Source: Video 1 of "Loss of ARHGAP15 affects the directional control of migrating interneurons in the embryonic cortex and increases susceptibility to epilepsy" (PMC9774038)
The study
The authors compare inhibitory interneurons of the mouse cortex with and without ARHGAP15, a protein that switches off the small GTPase RAC1, looking at migration, shape, position and electrical activity.

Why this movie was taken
It is the control for live imaging of radial migration. A 300 µm slice of E17.5 GAD67-eGFP cortex, with normal Arhgap15, was kept in culture and filmed with a 20x objective. Green is eGFP in GABAergic interneurons. Blue is a drawn track of one neuron's leading process position, not a stain. Neurons counted as radial if the leading process lay within 25° of a line perpendicular to the brain surface. The methods give one frame per 5 min; whether all frames are kept in this 10-frame file is not stated. No scale bar or clock.

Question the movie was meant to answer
What path does the leading process of a control interneuron take over time, and how straight is it?

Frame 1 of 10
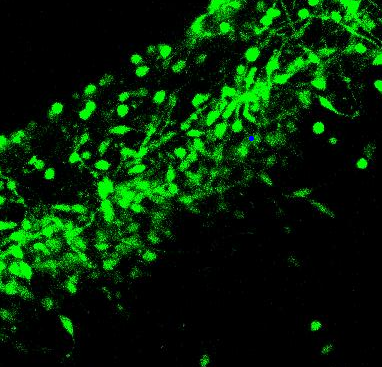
The system is a population of GABAergic interneurons settling into the late embryonic mouse cortex, here marked by eGFP from the Gad67 locus. In other work, these cells are born in the ventral forebrain, enter the cortex in tangential streams, one of them in the marginal zone just under the brain surface, then turn radially into the cortical plate (PMC11412908). Each extends a leading process whose tip explores and often branches, and the nucleus and soma follow in jumps. RAC1 drives the actin assembly behind this protrusion, and ARHGAP15 restrains it by promoting RAC1's inactive, GDP-bound state (PMC5054378). With ARHGAP15 presumably intact, this slice sets the baseline for how straight a leading process advances.

Most labelled neurons are packed into a broad oblique band, probably a migratory stream together with tissue just beneath it. On one flank the cells end along a fairly smooth edge with no labelled cell beyond, so this is probably the brain surface; on the other flank scattered cells continue, probably deeper cortex. Many somata are spindle-shaped, and a few on the sparse deep-looking side trail or extend a thin process, one long and curved, as expected of migrating cells. Others look round, perhaps because they are pausing or their processes leave the focal plane. The track is a single point at the edge of the densest cluster, so it marks a starting position; direction and straightness are still unknown.

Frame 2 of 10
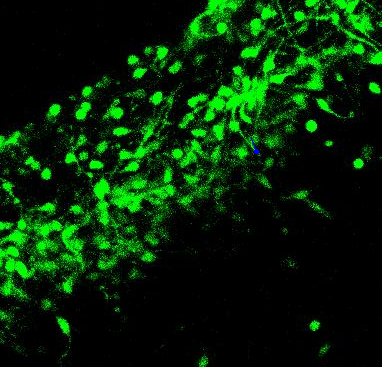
The tracked interneuron is pushing its leading process out of the dense band into the sparser tissue, roughly perpendicular to the band's long axis. A thin process now links a compact soma at the edge of the cluster to the tracked tip, where almost none was visible before. The soma has hardly moved relative to its neighbours, so the tip is advancing ahead of the cell body. RAC1-driven actin assembly probably powers this, with microtubules stabilising the new shaft. The process might instead have tilted into focus. A single step gives a direction but cannot test straightness, and the whole slice drifted slightly sideways, which makes the uncorrected track look steeper than the true path.

Elsewhere, neurons move independently: in the lower part of the band, one of two adjoining somata has shifted about a cell length away from its partner, a displacement consistent with a nuclear jump. Most other cells keep their relative positions.

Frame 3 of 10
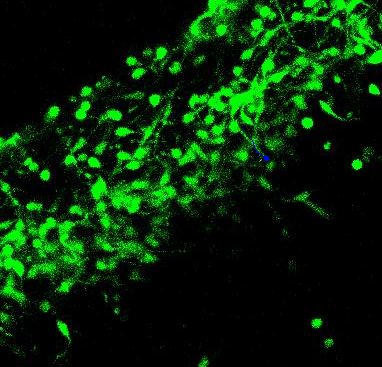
The tracked interneuron keeps extending its leading process into the sparser tissue while its soma stays at the edge of the cluster, so this is still extension without a nuclear jump. The second step is about as long as the first, consistent with sustained actin assembly at the tip. The track bends between the two steps by roughly 35 degrees; slice drift in the first step accounts for about a third of that, leaving a turn of roughly 20 to 25 degrees. The line from soma to tip has barely changed direction, so this looks like a small steering correction rather than a new course.

On the opposite, probably surface-facing side of the lower band, the neuron that had just separated from its adjoining partner has moved on by about another body length, along a faint process that extended ahead of it. It is therefore travelling over successive steps, in a direction closer to the band's long axis than to the tracked cell's path. In other interneurons, actomyosin contraction behind the nucleus and microtubule-dynein pulling drive such nucleokinesis. Extension in one cell and soma movement in another are clearly not synchronised across the population.

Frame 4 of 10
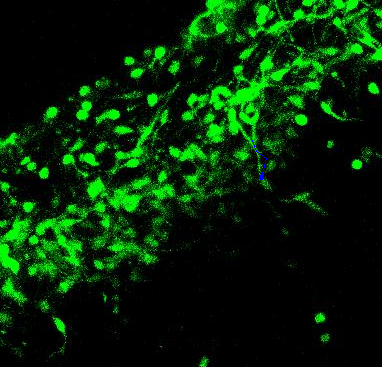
The tracked tip has turned sharply, by roughly 70 degrees, while still heading away from the dense band, so this control process is not advancing in a straight line. The turn exceeds the slight slice drift. The visible shaft now runs to the new tip without passing through the previous tip position. It therefore probably swung sideways, or a new branch extended as the old tip withdrew; in other work, interneurons steer by such branch selection. Neither branching nor retraction is directly visible, and a focus change or tracking error could contribute.

The step is longer than the last, and the proximal shaft looks thicker, perhaps as cytoplasm moves in or it enters focus. The soma I assigned to this tip appears elongated, possibly overlapping a neighbour, without clear forward displacement. A second process from adjacent cells now converges near the track's start, so my earlier assignment of that soma is less certain.

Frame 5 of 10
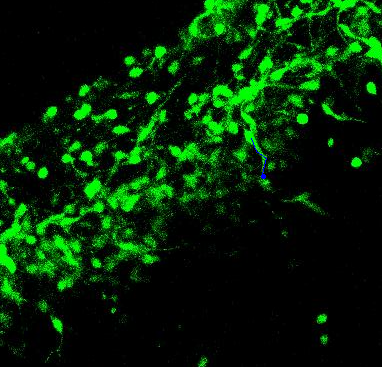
The tracked interneuron has switched from extending its process to moving its cell body, the first nuclear jump seen along this path. The tip has barely moved, by no more than about slice drift, while a thick, bright swelling now fills the proximal shaft at the track's start, where only thin processes lay before. A soma has most likely slid at least one body length into the process. In other interneurons, actomyosin contraction behind the nucleus and dynein pulling ahead of it drive such a jump while the tip pauses. Two adjoining cells lay behind this shaft and their outlines have rearranged, so I cannot say which one moved.

The shaft now bends through the earlier corner of the track, which weakens my suggestion that it had swung away or switched branches; the tip may simply have turned.

On the surface-facing side of the lower band, the neuron that has been travelling since it left its partner has most likely reached a cluster: its round soma has become a spindle whose far end joins the cells there. Most neighbours stay in place, so soma movement remains unsynchronised.

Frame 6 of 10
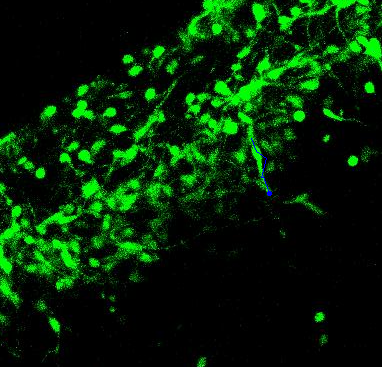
The tracked interneuron is now advancing its cell body and leading process together. A long, spindle-shaped soma fills the part of the process where only a thin shaft lay before, about one and a half body lengths beyond the swelling of the last frame. A thinner strand links its rear to a second soma that stayed put, so the front cell of the earlier pair is the likely mover; the strand could be its trailing process or belong to the stationary cell. The stretched shape suggests a soma being squeezed and pulled forward, probably by rear actomyosin contraction and dynein traction.

The tip has resumed extension away from the band, by nearly the longest step so far. It passes beside a faint, stationary neighbour that has lain just ahead since before the process existed, so overlap with that cell may blur the exact tip. Soma and shaft now form a nearly straight line that cuts inside the track's corner by more than the slice drift. The earlier sharp turn therefore looks like a temporary detour, perhaps straightened by tension during the jump, and the overall heading has stayed fairly consistent.

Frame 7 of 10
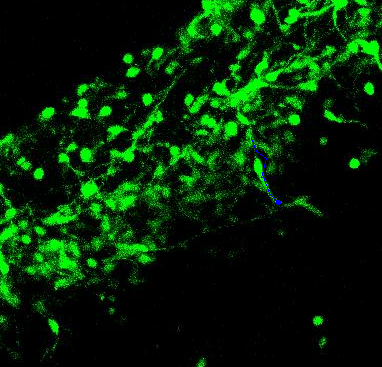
The tracked interneuron is still carrying its cell body forward while its leading process extends. The long spindle of the last frame has become a compact, teardrop-shaped soma about one body length farther along, so the forward run continues, though more slowly than in the previous interval. Soma and tip advance by similar amounts, consistent with protrusion and traction working together.

The strand behind the soma has parted: its rear part remains as a short process beside the stationary cell, and a dark gap now separates it from the moving soma. Much of that strand therefore probably belonged to the neighbour, and only the stretch nearest the soma was pulled in, thinned or lost from focus. A slender shaft leads from soma to tip, keeping the polarised shape.

The tip has advanced more than the slice drift, veering by roughly 25 degrees but still heading away from the band. It now lies next to a fine process of a branched neighbour. They may touch or merely overlap in projection, so I cannot say whether contact steers the tip.

In the band, a neuron shows a clearer thin process ending in a small bulb, possibly a growth cone, while its soma stays put. Some somata have changed outline without clear displacement, so activity remains unsynchronised.

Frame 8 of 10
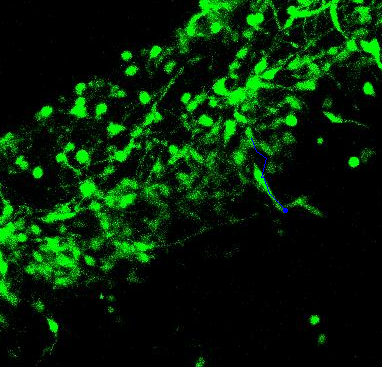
The tracked interneuron keeps moving its cell body forward at about the pace of the previous interval while its leading process goes on extending, so this is one sustained advance rather than a new jump after a stop. The teardrop soma of the last frame is somewhat longer and tapers at both ends. Its rear has also advanced, so the cell has not merely stretched. Soma and tip moved by similar amounts, nearly one body length, both against the slight slice drift, leaving their separation almost unchanged. Actin-driven protrusion in front and actomyosin or dynein forces on the nucleus are probably working together.

The tip holds nearly the same heading as in its previous step, so the recent path is much straighter than the early zigzag. It passes beside the branched neighbour's process without turning along it, which weakens the idea that contact guides it.

A long, thin process from the lower band now ends farther from this tip, through retraction or loss of focus. Near the densest part of the band's far end, another neuron's process has thickened abruptly, possibly as its soma enters it.

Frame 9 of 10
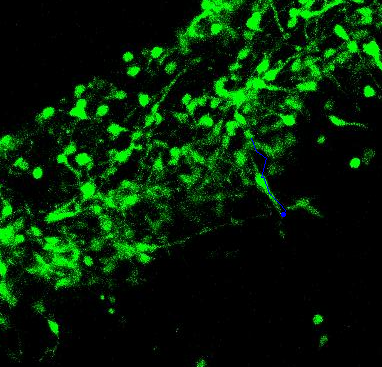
The tracked interneuron now pauses at both ends: its cell body has almost stopped after about 15 minutes of steady advance, and its leading process nearly stalls. The spindle of the last frame has rounded into a compact teardrop, mainly because its rear has drawn up, while the middle of the soma moved only about a fifth of a body length. A faint strand trails behind it, consistent with actomyosin contracting the rear at the end of a forward run. The tip has made only a short step, slightly sideways relative to the drift and away from the branched neighbour, so this looks more like the shaft straightening or a small steering correction than sustained growth. Soma and shaft remain nearly straight even though the track gains another kink.

At the band's far end, the thickened process has been replaced by a distinct spindle soma near its leading end, which supports the earlier suggestion that a nucleus was moving into it. The long process from the lower band again reaches close to the tracked tip, so it either regrew or returned to focus; lasting retraction now looks unlikely.

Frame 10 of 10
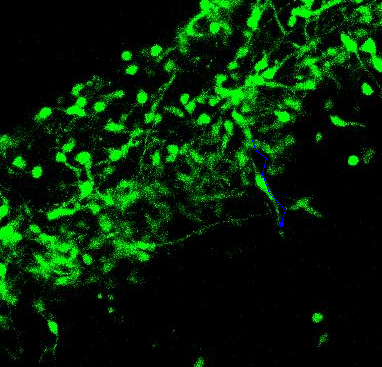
The tracked interneuron has swung back to leading-process growth: the tip advances well beyond the slice drift while the teardrop soma creeps only slightly forward. The slender shaft ahead of the soma is longer and lies inside the track's last corner, as with the first detour, so the shaft is straighter than its tip's record. RAC1-driven actin assembly probably resumed. The dim spot just beyond the tip is a separate, stationary cell, and the stretch before it was almost dark in the last frame, which favours growth, although a thin process coming into focus could look the same. The tip has also left the branched neighbour behind.

Overall, the track zigzags but keeps heading away from the band, with net displacement roughly nine-tenths of path length (0.88, with or without drift correction). The net heading lies within about 10 degrees of perpendicular to the band's outer edge, probably the brain surface. That fits steering corrections around a persistent radial heading; one cell cannot reveal ARHGAP15's role.

In the band, a round neuron now shows a thick process reaching an adjacent soma, by growth or refocusing. At the far end, a spindle soma has moved toward a neighbour, probably another nuclear jump.

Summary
Late embryonic cortical interneurons, marked by Gad67-driven eGFP, migrate by extending a leading process and then moving nucleus and soma into it. Times assume every 5 min frame was kept. From 0 to 15 min (frames 1–4), the tracked cell's process grew out of the dense band and turned sharply, with little soma movement. At about 20 min (frame 5) the tip paused while a soma-like swelling entered the shaft. From 20 to 35 min (frames 5–8) the soma advanced in every interval, by about one and a half, then about one, then nearly one body length, without a visible stop, while the tip advanced too. At 40 min soma and tip both nearly stalled as the rear drew up; at 45 min tip growth resumed and the soma barely moved. Neighbours moved out of step; one on the surface-facing side of the lower band travelled about three body lengths in 25 min, more nearly along the band than across it. Probably RAC1-driven actin assembly powers extension, and actomyosin and dynein move the nucleus, as in other interneurons; no molecular activity was imaged, and assignment of the early soma is uncertain.

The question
The movie answers this for one cell. The leading process takes a zigzag path with a persistent heading away from the band, covering a net distance of 0.88 of its path length, with or without drift correction. Frames 3, 4, 9 and 10 show the main kinks; frames 6–8 show a straighter run. In frames 6 and 10 the shaft lies inside the track's corners, so the process is straighter than its tip's record. If the band's outer edge parallels the brain surface, the net heading lies within about 10 degrees of radial, although single growth steps stray by up to about 40 degrees. The one tracked cell in the matching knock-out movie is less straight (about 0.63), but one projected cell per movie, without scale or genotype label, cannot represent controls or show ARHGAP15's effect.

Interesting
1. The shaft repeatedly straightens after tip detours (frames 4–6 and 8–10). Tension may pull it straight, or a parallel branch may replace the first. Moderately sure of the straightening, unsure why. Test: fast volumetric imaging with membrane and F-actin reporters, plus shaft laser cutting or myosin inhibition.

2. A lower-band neuron's thin process appears far longer by frame 6 than in frame 1 and stays mostly long, while its soma barely moves beyond drift. Between frames 4 and 6 it lengthens at more than twice the tracked tip's fastest rate, and it then tends to brighten along its length, so coming into focus now looks more likely than growth. It could be a leading process uncoupled from nucleokinesis, or an axon. Test: sparse labelling, z-stacks and axon markers.

3. A round soma on the sparse flank, with no obvious leading process in most frames, shifts toward the band by almost three of its own diameters beyond drift (frames 1–10), gaining a short taper on its leading side in the last two. It may migrate with its process out of plane, or be displaced by local tissue movement. Fairly sure of displacement. Test: 3D tracking against a nuclear label in all cells.

